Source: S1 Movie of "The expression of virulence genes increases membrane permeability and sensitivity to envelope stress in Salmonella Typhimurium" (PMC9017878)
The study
The authors compare Salmonella cells that do or do not express the HilD virulence regulon, which only part of a genetically identical population switches on, and test their membrane properties and response to stress.

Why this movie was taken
It follows single cells live during a severe Tris-EDTA (TE) treatment, which destabilises the lipopolysaccharide of the outer membrane. Wild-type SL1344 carrying the PprgH::gfp reporter, in late exponential phase, was loaded into a CellASIC ONIX microfluidic chip (0.7 µm high compartments), kept in spent LB for 60 min, then switched to 100 mM Tris-10 mM EDTA with propidium iodide (PI, 30 µg/ml) in distilled water. Green: GFP, HilD regulon ON; cells without green are scored OFF. Red: PI, which stains DNA when the membrane is disrupted. Grey: transmitted-light image. One panel, one frame every 2 min; printed clock from -16 to 60 min, with 0 apparently the start of TE. No scale bar is visible in the frames supplied.

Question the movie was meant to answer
How do individual cells respond to TE over time, and does the response depend on their reporter state?

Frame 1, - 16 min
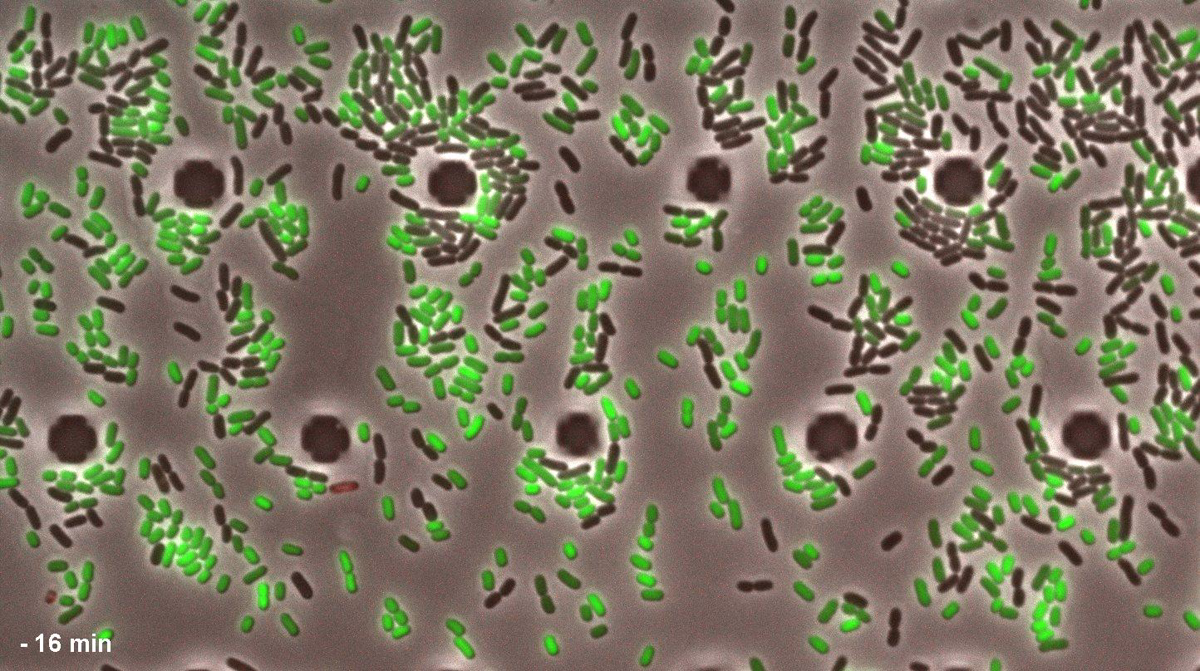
This is a clonal *Salmonella* population split into two physiological states. In ON cells, HilD drives the SPI-1 regulon, including *prgH*, which encodes a ring protein of the type III secretion needle used to invade host cells. Positive feedback around HilD is known to make this switch bistable. The frame shows the split: GFP-bright cells lie among dark OFF siblings, often within one cluster. Brightness also varies among ON cells, probably because they switched on at different times or express at different strengths, as GFP tends to persist. Many ON cells look shorter than their OFF neighbours, some of which are constricted at mid-cell. That fits the growth cost of SPI-1 expression reported elsewhere, though one frame cannot show growth rate.

Each cell is enclosed by an inner membrane, a thin peptidoglycan wall and an outer membrane whose LPS molecules are bridged by Mg²⁺ and Ca²⁺. EDTA will strip those cations and Tris helps loosen the LPS. PI must also cross the inner membrane to reach DNA, so it reports failure of the whole barrier.

The cells are still in spent LB, and nearly all, ON and OFF, exclude PI or have not yet met it. Only a couple of faintly red cells, near the lower posts and edge, appear already compromised, so the later comparison starts from largely intact envelopes.

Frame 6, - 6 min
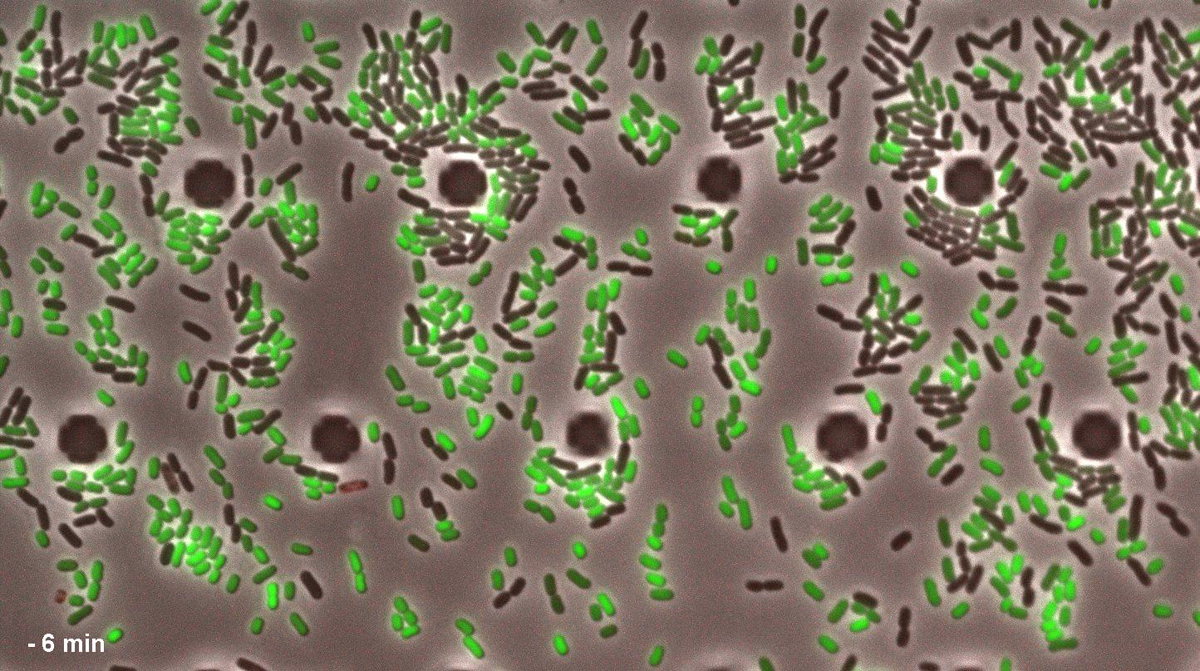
The population is still growing slowly in spent LB before the TE switch, and the OFF cells do most of that growing. Over these ten minutes isolated OFF cells lengthen by roughly 4%, isolated ON cells by only about 1%. One long OFF rod beside the first upper post constricts at mid-cell until its two halves look almost separate, while many other constricted cells stay joined. In richer conditions *Salmonella* OFF cells double in about half an hour (PMC3145796), so depleted nutrients are probably slowing both states. The remaining gap fits the retarded growth of SPI-1-expressing cells described in that study. After HilD induction, a drained membrane potential and a stringent response have been found in other work (PMC10298799) and might contribute, but nothing here reports them.

The ON/OFF pattern is unchanged. GFP is stable and needs time to mature, so this rules out abrupt changes in reporter level but not recent changes in HilD activity.

The two PI-positive cells persist, and one OFF cell near the first lower post now stains very faintly. It may be losing its barrier, but a single weak signal is not a population response. Because PI is supplied with TE, its availability before the switch is uncertain, so the lack of staining elsewhere is not full proof of intact envelopes.

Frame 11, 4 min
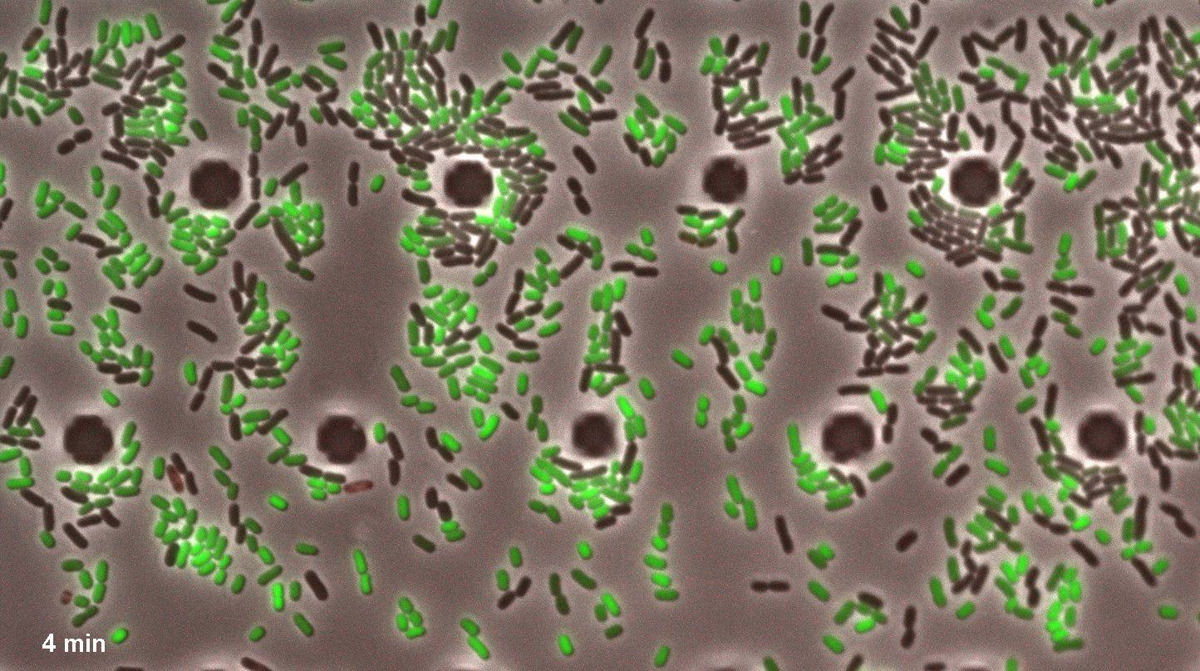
The switch to TE is marked at 0 min, but it has not yet changed the barrier of nearly all ON and OFF cells. At four minutes GFP remains inside the ON cells and there is no wave of PI staining in either group. Growth even carries across the switch: the OFF rod beside the first upper post has separated into two cells, and a dim ON rod just above it constricts into two by 4 min.

The lag may be mostly a matter of delivery. PI has not yet risen in the cell-free medium, so TE has probably not fully replaced the spent LB. The only hint of its arrival is the already leaky OFF cell near the first lower post, which brightens slightly between 2 and 4 min. A dim ON cell below the third upper post carries a faint stain, but it is no stronger than at -6 min. The absence of PI in other cells is therefore weak evidence of intact membranes, whereas retained GFP does argue against gross rupture of the ON cells.

Once TE arrives, outer-membrane damage should come first. In *E. coli*, EDTA is reported to remove some 50 to 80% of the LPS without greatly affecting viability (PMC12535489), so a damaged outer membrane can still surround a sealed inner one. Neither GFP nor PI reports that first step.

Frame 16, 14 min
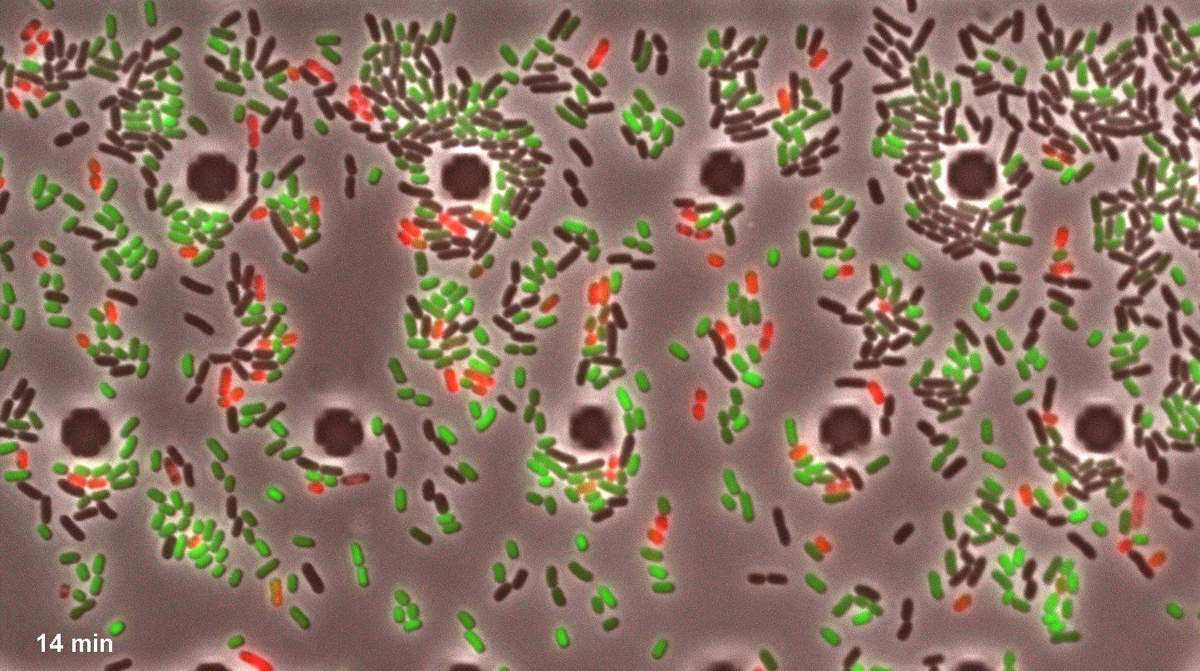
Barrier failure begins as TE reaches the cells, and it falls mainly on ON cells from the start. PI rises in the cell-free medium at 6 min. By then a few cells have already given way: some ON cells lose GFP just before they stain, and a long OFF cell beside the fifth lower post turns into a pale, weakly stained ghost, which suggests that it lysed. The earlier lag therefore probably reflects delivery more than resistance.

From 8 min scattered cells follow across the chamber. By 14 min roughly one ON cell in seven admits PI, against two or three of some 400 OFF cells, including one below the second upper post. The stained pair in the chain beside the first upper post was dimly ON, and the OFF-rich cluster around the fourth is almost spared. Once a cell starts to stain, it usually brightens within two to four minutes and stays stained, whereas touching neighbours can remain sealed. This suggests each envelope crosses its own threshold after probable LPS loss, when the inner membrane also gives way.

Dying ON cells pass through mixed GFP and PI signal and lose about two thirds of their GFP within a few minutes, probably by leakage, yet most keep their rod shape. Intact ON cells also dim, several times faster than before TE. Bleaching alone is therefore an unlikely cause; halted GFP synthesis or altered cytoplasmic pH may add to it, so GFP loss alone does not prove rupture.

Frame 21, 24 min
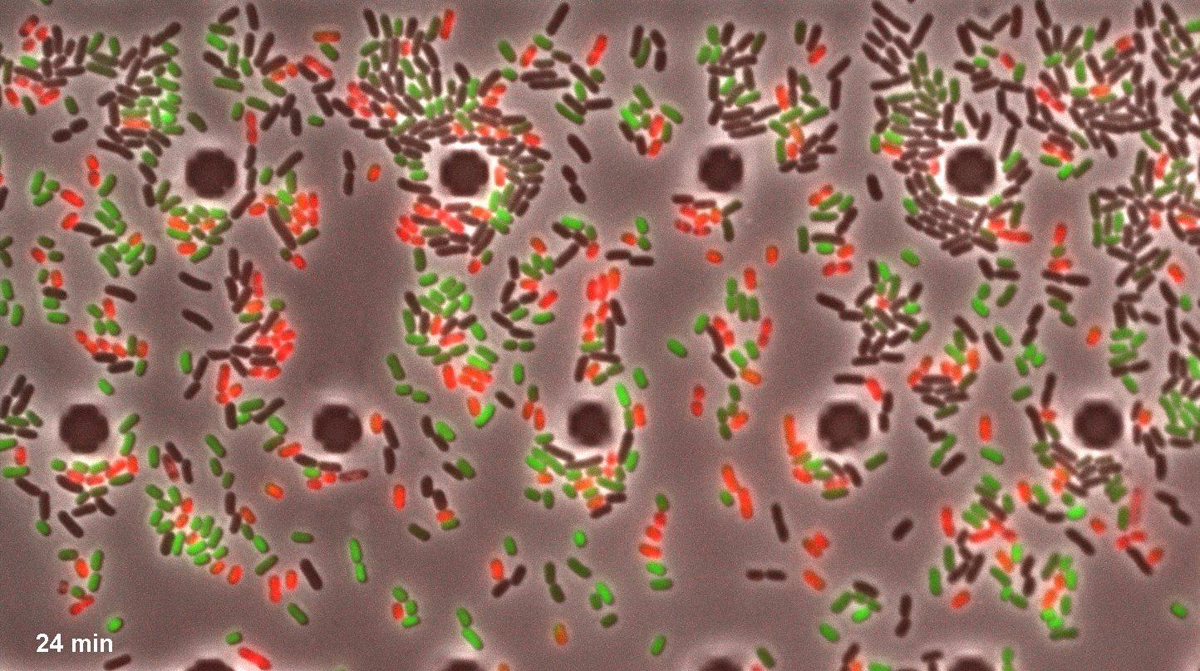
Barrier failure keeps spreading through the ON subpopulation, and the bias is now strong: about 36% of ON cells admit PI by 24 min, against roughly 1% of OFF cells. Beside the fourth lower post, several touching ON cells take up PI between 16 and 18 min, and others follow by 24 min, while the stack of OFF siblings against them stays sealed. Because these neighbours share essentially the same TE, uneven delivery is an unlikely explanation. Isolated ON cells also fail, so damage need not pass between neighbours, whereas isolated OFF cells and most of the OFF cells around the fourth upper post still exclude PI.

The bias is also graded. By 24 min nearly half of the brightest third of ON cells have failed but only a quarter of the dimmest third, as expected if stronger or longer HilD output weakens the envelope more. The link is loose: the ON cell flanking the fourth lower post is sealed at 20 min, mixed at 22 and strongly stained at 24, while many others, including bright ones, still hold.

HilD activity probably leaves the envelope with less reserve, perhaps through secretion-system assembly or altered membrane composition, though neither is visible. Most stained cells remain rods, suggesting that peptidoglycan still holds their shape.

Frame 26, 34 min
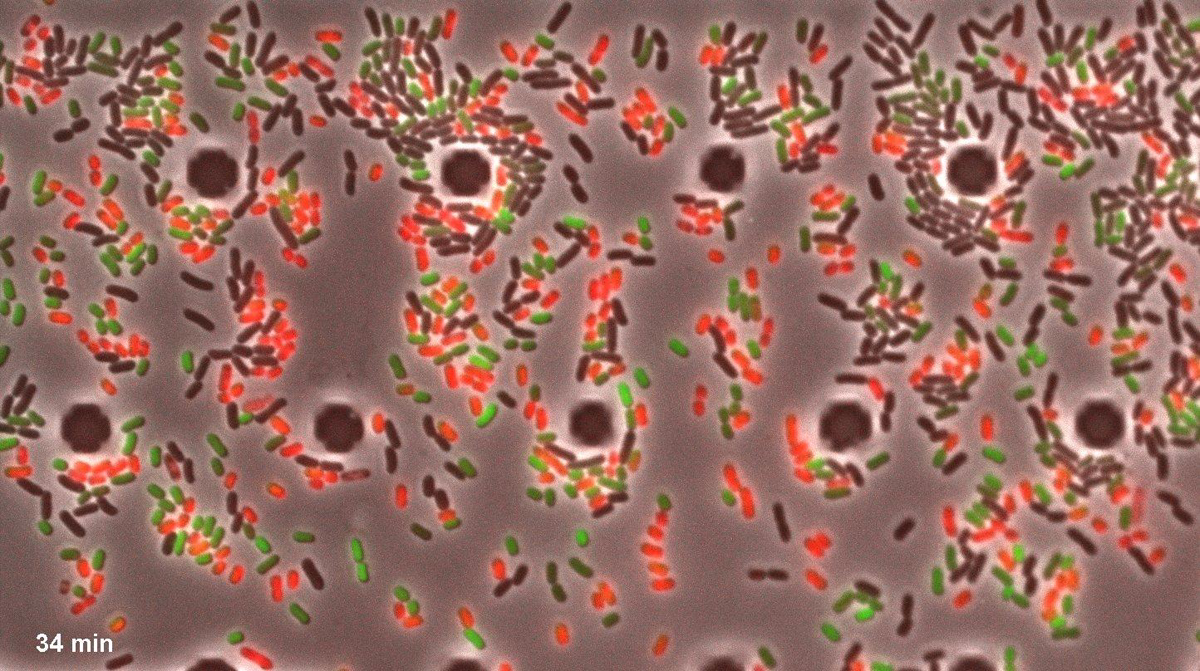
The ON subpopulation keeps losing its barrier, and the OFF cells mostly do not: about half of the ON cells now admit PI, against some 2% of OFF cells. In the ON-rich cluster below the second upper post, more cells pass through mixed GFP and PI signal from 26 min, and many are fully stained by 34 min. The small group left of the third upper post fails in steps: two members have stained by 24 min, three more do so between 28 and 32, including the brightest, and two still hold at 34. High reporter level goes with earlier failure on average, since about two thirds of the brightest ON cells have failed but little over a third of the dimmest. It does not decide the fate of a single cell, however, as the bright ON cell beside the third lower post still holds.

Most OFF cells around the second and fourth upper posts, and an isolated OFF pair between the second and third, remain sealed. OFF resistance is not absolute: one OFF cell between the third and fourth upper posts admits PI at 26 to 28 min.

A few cells burst rather than merely leak. An ON cell to the left of the second lower post loses almost all its GFP between 28 and 30 min and becomes pale and patchily stained, which suggests lysis.

Sustained exposure probably erodes a smaller reserve in ON envelopes, with cell-to-cell differences setting the timing. Surviving ON cells continue to dim while excluding PI, so gross leakage is an unlikely cause of that loss.

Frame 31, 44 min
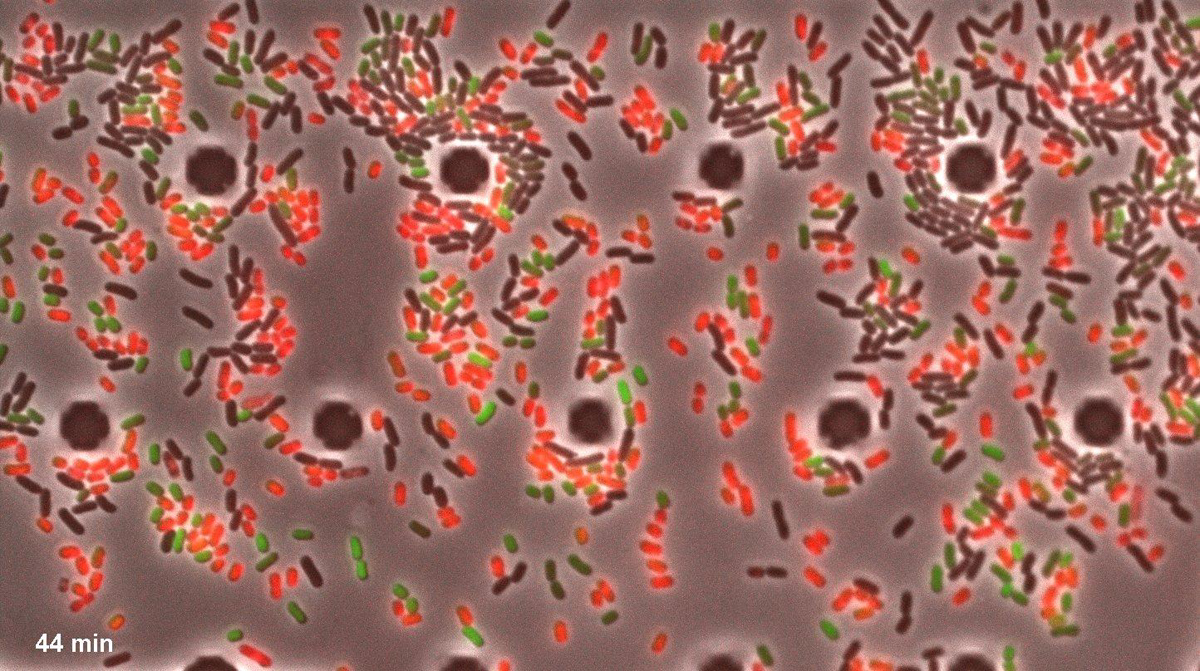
The ON subpopulation is still losing its barrier after more than half an hour in TE, while most OFF cells keep theirs. In the small ON group above and left of the fifth lower post, several bright cells admit PI between 36 and 38 min, but one touching companion still retains GFP at 44. The ON-rich cluster beneath the third lower post also converts substantially. The isolated ON cell between the third and fourth lower posts stains only at 42, so late failure needs no damaged neighbour.

Most OFF cells around the fourth upper post remain sealed, as does the bright ON cell beside the third lower post. ON envelopes therefore seem to have a lower but variable tolerance, perhaps set by LPS content, wall strength or how long SPI-1 has been active. Close failures among some neighbours might reflect shared ancestry or local conditions.

Because ruptured ON cells lose GFP, PI-stained cells must be assigned by their earlier reporter state; scoring them now would falsely inflate OFF losses.

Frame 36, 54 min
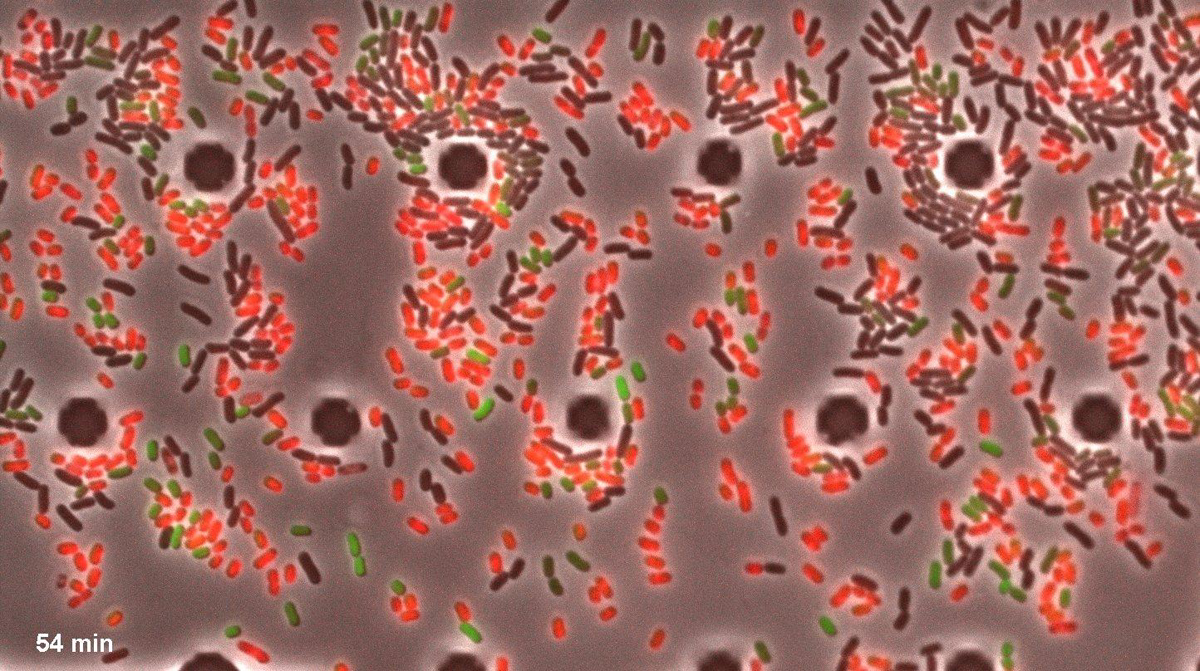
The ON subpopulation keeps losing its barrier one cell at a time, and most OFF cells still hold. The losses are not tailing off: about a third of the ON cells still sealed at 44 min admit PI by 54, a higher share than in the ten-minute periods before. If TE had only picked out the weakest cells early, the risk to those left should have fallen, so damage is probably accumulating in the remaining envelopes.

In the cluster above and to the right of the fourth lower post, an ON cell brighter than its companions at 44 min shows mixed GFP and PI signal at 46 and is strongly stained by 48, while most adjoining OFF cells stay sealed. ON cells beneath that post and at the left edge also fail. In a small ON group above the fifth lower post, the last sealed members take up PI together between 52 and 54, perhaps through shared history or local conditions.

GFP in these cells declines steadily until PI enters, with no brightening beforehand to announce rupture. Among the ON cells that had lasted to 44 min, brightness no longer distinguishes those that fail next from those that hold; the bright ON cell beside the third lower post is still sealed.

In an isolated pair between the third and fourth lower posts, one OFF cell that had been staining faintly becomes strongly PI-positive from 46 to 48 min while its partner does not, so OFF tolerance also varies, even between touching cells.

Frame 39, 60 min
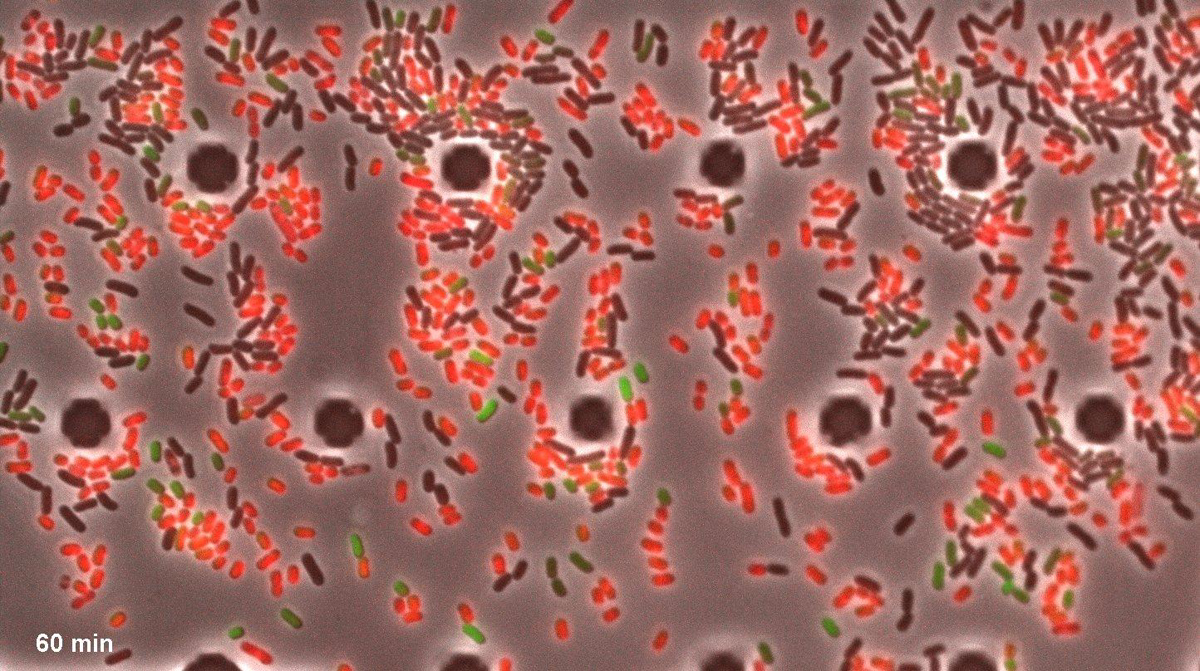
After an hour in TE, about 85% of ON cells have lost their barrier, against roughly 4% of OFF cells, and failures continue. Left of the second lower post, an ON cell shows mixed GFP and PI signal at 56 min and stains fully by 58. In a joined ON pair just below that post, one cell admits PI from 56 while its partner keeps GFP through 60, so their cytoplasms are probably already sealed apart by a septum, and even likely sisters of similar brightness differ in tolerance.

The ON cell at the lower right of the second upper post holds a steady GFP level through 56 min, then loses about half of it as PI enters at 58, so this rupture too comes without a visible forewarning. More than a third of the ON cells still sealed at 54 min fail in these last six minutes, in keeping with damage that keeps accumulating. Long OFF cells beside the first and second upper posts also turn PI-positive by 58, yet most OFF cells exclude PI, as does the bright ON cell at the third lower post.

The response therefore depends on reporter state but is probabilistic. PI shows which barriers failed, not whether HilD itself, its downstream products or the slower growth of ON cells weakened them.

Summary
A clonal *Salmonella* population divides into HilD-ON and OFF cells, and this division shapes how long their envelopes withstand TE. In spent LB (-16 to 0 min) almost all cells lack PI staining and keep their reporter pattern. Growth is slow but unequal: isolated OFF cells lengthen by about 6% and isolated ON cells by about 1%, and a few cells divide. EDTA is known to strip the cations bridging LPS, but PI stains DNA only once the inner membrane also leaks. PI itself becomes detectable in the medium only at about 6 min, so the quiet first minutes probably reflect delivery of TE as much as resistance.

From 6-8 min, scattered cells fail one by one, and the losses fall mainly on ON cells from the outset, while touching OFF siblings stay sealed. ON cells typically pass through mixed GFP and PI signal and lose about two thirds of their GFP within a few minutes. By 24 min about 36% of ON cells are stained, by 44 min 65% and by 60 min 85%. Only about 4% of OFF cells are stained at 60 min. Most failed cells keep their rod shape, so the wall probably persists after the membranes leak, although a few turn pale as if lysed.

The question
Individual cells respond asynchronously: each holds, then usually stains within a few minutes and stays stained. The response clearly depends on reporter state, since about 85% of some 540 ON cells but only about 4% of some 400 OFF cells fail within the hour in essentially the same medium, when stained cells are traced back to their state at 4 min. The bias is present by 14 min, when one in seven ON cells but hardly any OFF cells have failed. It is also graded: by 34 min about two thirds of the brightest third of ON cells have failed, against little over a third of the dimmest. The state shifts probability rather than fixing fate: some OFF cells fail and some bright ON cells survive. The movie answers the question clearly in direction and size for this one field, but not in cause: PI shows loss of barrier, not its molecular origin.

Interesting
Before TE, ON cells are shorter and elongate several-fold more slowly than OFF cells, as expected from the known cost of SPI-1 expression (PMC3145796). Length alone does not explain fragility, because ON cells still fail far more often than OFF cells of similar length (fairly confident, although crowded cells are hard to outline). Slow growth itself, or a drained membrane potential like that seen after HilD induction elsewhere (PMC10298799), might contribute; that is a guess. Comparing survival with prior growth rate, and using *hilD* and SPI-1 structural mutants, would separate these causes.

ON cells fail over nearly an hour, and the risk to those still sealed rises, from about 14% in the first ten minutes of staining to about a third between 44 and 54 min. Accumulating damage explains this better than early loss of a fragile minority. Touching ON cells also fail closer together in time than chance predicts (about 17 min apart rather than 22), yet one joined pair contains a stained and a sealed cell at 60 min. Shared ancestry or local conditions could synchronise neighbours; which one is unknown. Lineage tracking from HilD activation into TE would test this.

Sealed ON cells dim by little more than 1% per ten minutes before TE but by roughly 7-12% afterwards, while still excluding PI. Bleaching at an unchanged exposure would not speed up in this way, so the cytoplasm has probably changed before the barrier fails, through a fall in pH or an end to GFP synthesis. GFP shows no brightening before PI enters. Confidence in the speed-up is high, in its cause low. A ratiometric pH sensor, a membrane-potential dye and a blocked-translation control would tell these apart.

